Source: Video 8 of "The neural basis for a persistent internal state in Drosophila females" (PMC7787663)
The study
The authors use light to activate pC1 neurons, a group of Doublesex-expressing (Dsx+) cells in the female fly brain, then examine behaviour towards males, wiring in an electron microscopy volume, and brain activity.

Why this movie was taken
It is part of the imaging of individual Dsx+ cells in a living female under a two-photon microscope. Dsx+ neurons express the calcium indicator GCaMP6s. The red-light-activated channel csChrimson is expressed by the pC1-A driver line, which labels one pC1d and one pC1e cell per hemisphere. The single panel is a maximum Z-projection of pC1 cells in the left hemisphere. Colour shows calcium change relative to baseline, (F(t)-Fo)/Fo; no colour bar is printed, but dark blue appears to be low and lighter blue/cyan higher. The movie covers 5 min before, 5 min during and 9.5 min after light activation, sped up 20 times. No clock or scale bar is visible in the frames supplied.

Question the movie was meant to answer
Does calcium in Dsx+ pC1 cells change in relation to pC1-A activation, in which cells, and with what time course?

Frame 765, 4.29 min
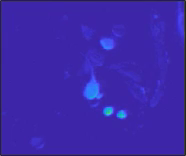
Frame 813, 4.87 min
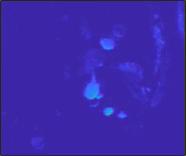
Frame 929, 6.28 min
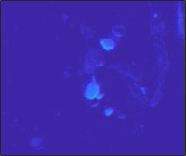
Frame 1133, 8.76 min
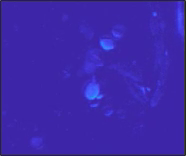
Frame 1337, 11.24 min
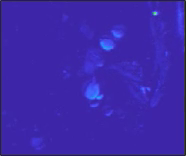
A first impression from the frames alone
A recruited soma keeps raised calcium for over nine minutes after the light, outlasting the most strongly activated sites. Seen: the two compact sites are brightest in the light but fall to weak crescents by about frame 1133. The teardrop soma's broad interior halves over about four minutes of darkness, then levels at about two fifths of its light-off value. Known: csChrimson closure and GCaMP6s decay take far less time. Inference: pC1-A activation may trigger a lasting state held by recurrence among other cells, slow modulation or intrinsic persistence. High calcium in the two brightest sites does not seem to be needed. Slow calcium handling in this soma, or drift, remains possible.

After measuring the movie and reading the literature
Some fly brain cells stay active after light
In one female fly, 3 of 5 light-responsive brain cell sites, including a large teardrop-shaped one, still read above baseline nine minutes after the light while the two brightest sites faded, a persistence the source paper already plots, but by the end of this movie tissue drift could account for a signal of that size.

The decisive tests, raw motion-corrected volumes, a no-csChrimson movie and an electrical recording, could not be run. The one drift test available passed at four minutes and failed at the end.

When pC1-A neurons are driven by light in this female, five Dsx+ sites gain calcium early. Two small ones are by far the brightest. A larger teardrop-shaped body with a neurite builds up slowly. After the light, 3 of the 5 keep over 40% of their light-off value to the end: the teardrop, its small neighbour and an upper soma. The two brightest fall to 8% and 2%. So the reader's contrast is real, but the teardrop is one of three and not the most persistent.

The teardrop's interior is at 54% of its light-off value after four minutes and 42% at the end, close to the reader's figures. "Levels" is too strong: its upper part falls to a quarter and is still falling, while its lower rim holds. The centre of brightness slides downward, and crescents grow on the lower edges of cells.

How much could drift add? Four places with little early response act as references, chosen after the fact. At four minutes the teardrop exceeds all four. At the end it exceeds only two; one soma almost silent early in the light reads nearly twice as high. A fit with shift terms still leaves about 0.6 of the light-off image, but it worsens with time. I therefore trust the elevation for about four dark minutes and regard the remaining five as probable, of unknown size.

The source paper already reports this. Its text cites this movie for pC1 cells with strong persistent activity and notes that some decay faster than others. Figure 8A shows the same field, mirrored, beside a heat map in which several somas stay saturated for ten minutes while others go dark. One example trace falls and holds at about half height. Controls cluster near zero.

Seen: lasting fluorescence in three sites of one hemisphere of one fly. Untested: firing, recurrence, modulation, intrinsic persistence and slow calcium handling. The brightest sites are not bright late on, yet their identity is unmarked, so whether they are unnecessary is not shown. The teardrop may be several overlapping cells. Later work found no persistent activity in pC1d or aIPg after either was stimulated, even for five minutes, which weakens a simple loop between them. This is a published finding, and the movie adds a caution about drift.

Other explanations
(1) Drift makes most of the late tail (about 35% for the end of the movie, about 10% for the first 4 min). FOR: upper-right soma, almost silent early in the light (0.004), rises to 0.247 by the end; crescent 0.058 to 0.142; rims rise while the teardrop's top falls; a toy simulation shows axial drift plus max projection can lift a whole interior (uncalibrated). AGAINST: smooth fall from light-off; sites 1 and 2 at 2-8% (but smaller, perhaps at other depths). The upper-right rise could instead be a true late response; the references were chosen post hoc.
(2) Slow calcium handling in this cell rather than continued activity (cannot be separated; perhaps 35% as mechanism). FOR: slow build-up through the light, 0.08 to 0.28. AGAINST: none measured here.
(3) Channel or indicator kinetics alone (<5%): sites 1 and 2 fall much faster under the same imaging.
(4) Stitch or colour-map artefact (<5%): whole-core steps are small after light-off (|z|<2), but its upper part steps at 502 (z 5.7) and 754 (z -3.5).
(5) Bleaching gives the wrong sign (inference).

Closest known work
Nearest: PMC7787663, the source (opened): the same persistence, across many somas and with controls. Left as new: only the within-fly contrast (2 brightest sites fade, 3 weaker ones last) and the drift caution. PMC12296262 (opened): stimulating pC1d or aIPg for 30 s or 300 s gives no persistent activity in pC1d or aIPg; short-stimulus tau 5-20 s. It argues against a pC1d-aIPg loop holding activity, but pC1d and pC1e were not driven together in that imaging and other pC1 cells were not its target. PMC7787668 (opened): same circuit; aIPg behaviour outlasts light by tens of seconds, little persistence with pC1d. PMC4749567 and PMC7318612 (not opened, abstracts only): male P1 persistent state; z-motion artefacts.

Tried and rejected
Whole-soma means replaced by row profiles and top/bottom splits, then eroded masks for 10 regions. Gradient fit for drift failed once on a code error, rerun; rough only. Drift reference test: passed at +4 min (4 of 4), failed at the end (2 of 4). Stitch frames do not explain the whole-core tail, though its upper part steps at 502 and 754. Video 7 as a repeat: no matching cell; right edge rises 0.022 to 0.334, probably drift (inference). Toy drift simulation is illustrative only. The first draft compared the teardrop with only the two fading sites; counting all five responders changed the wording.

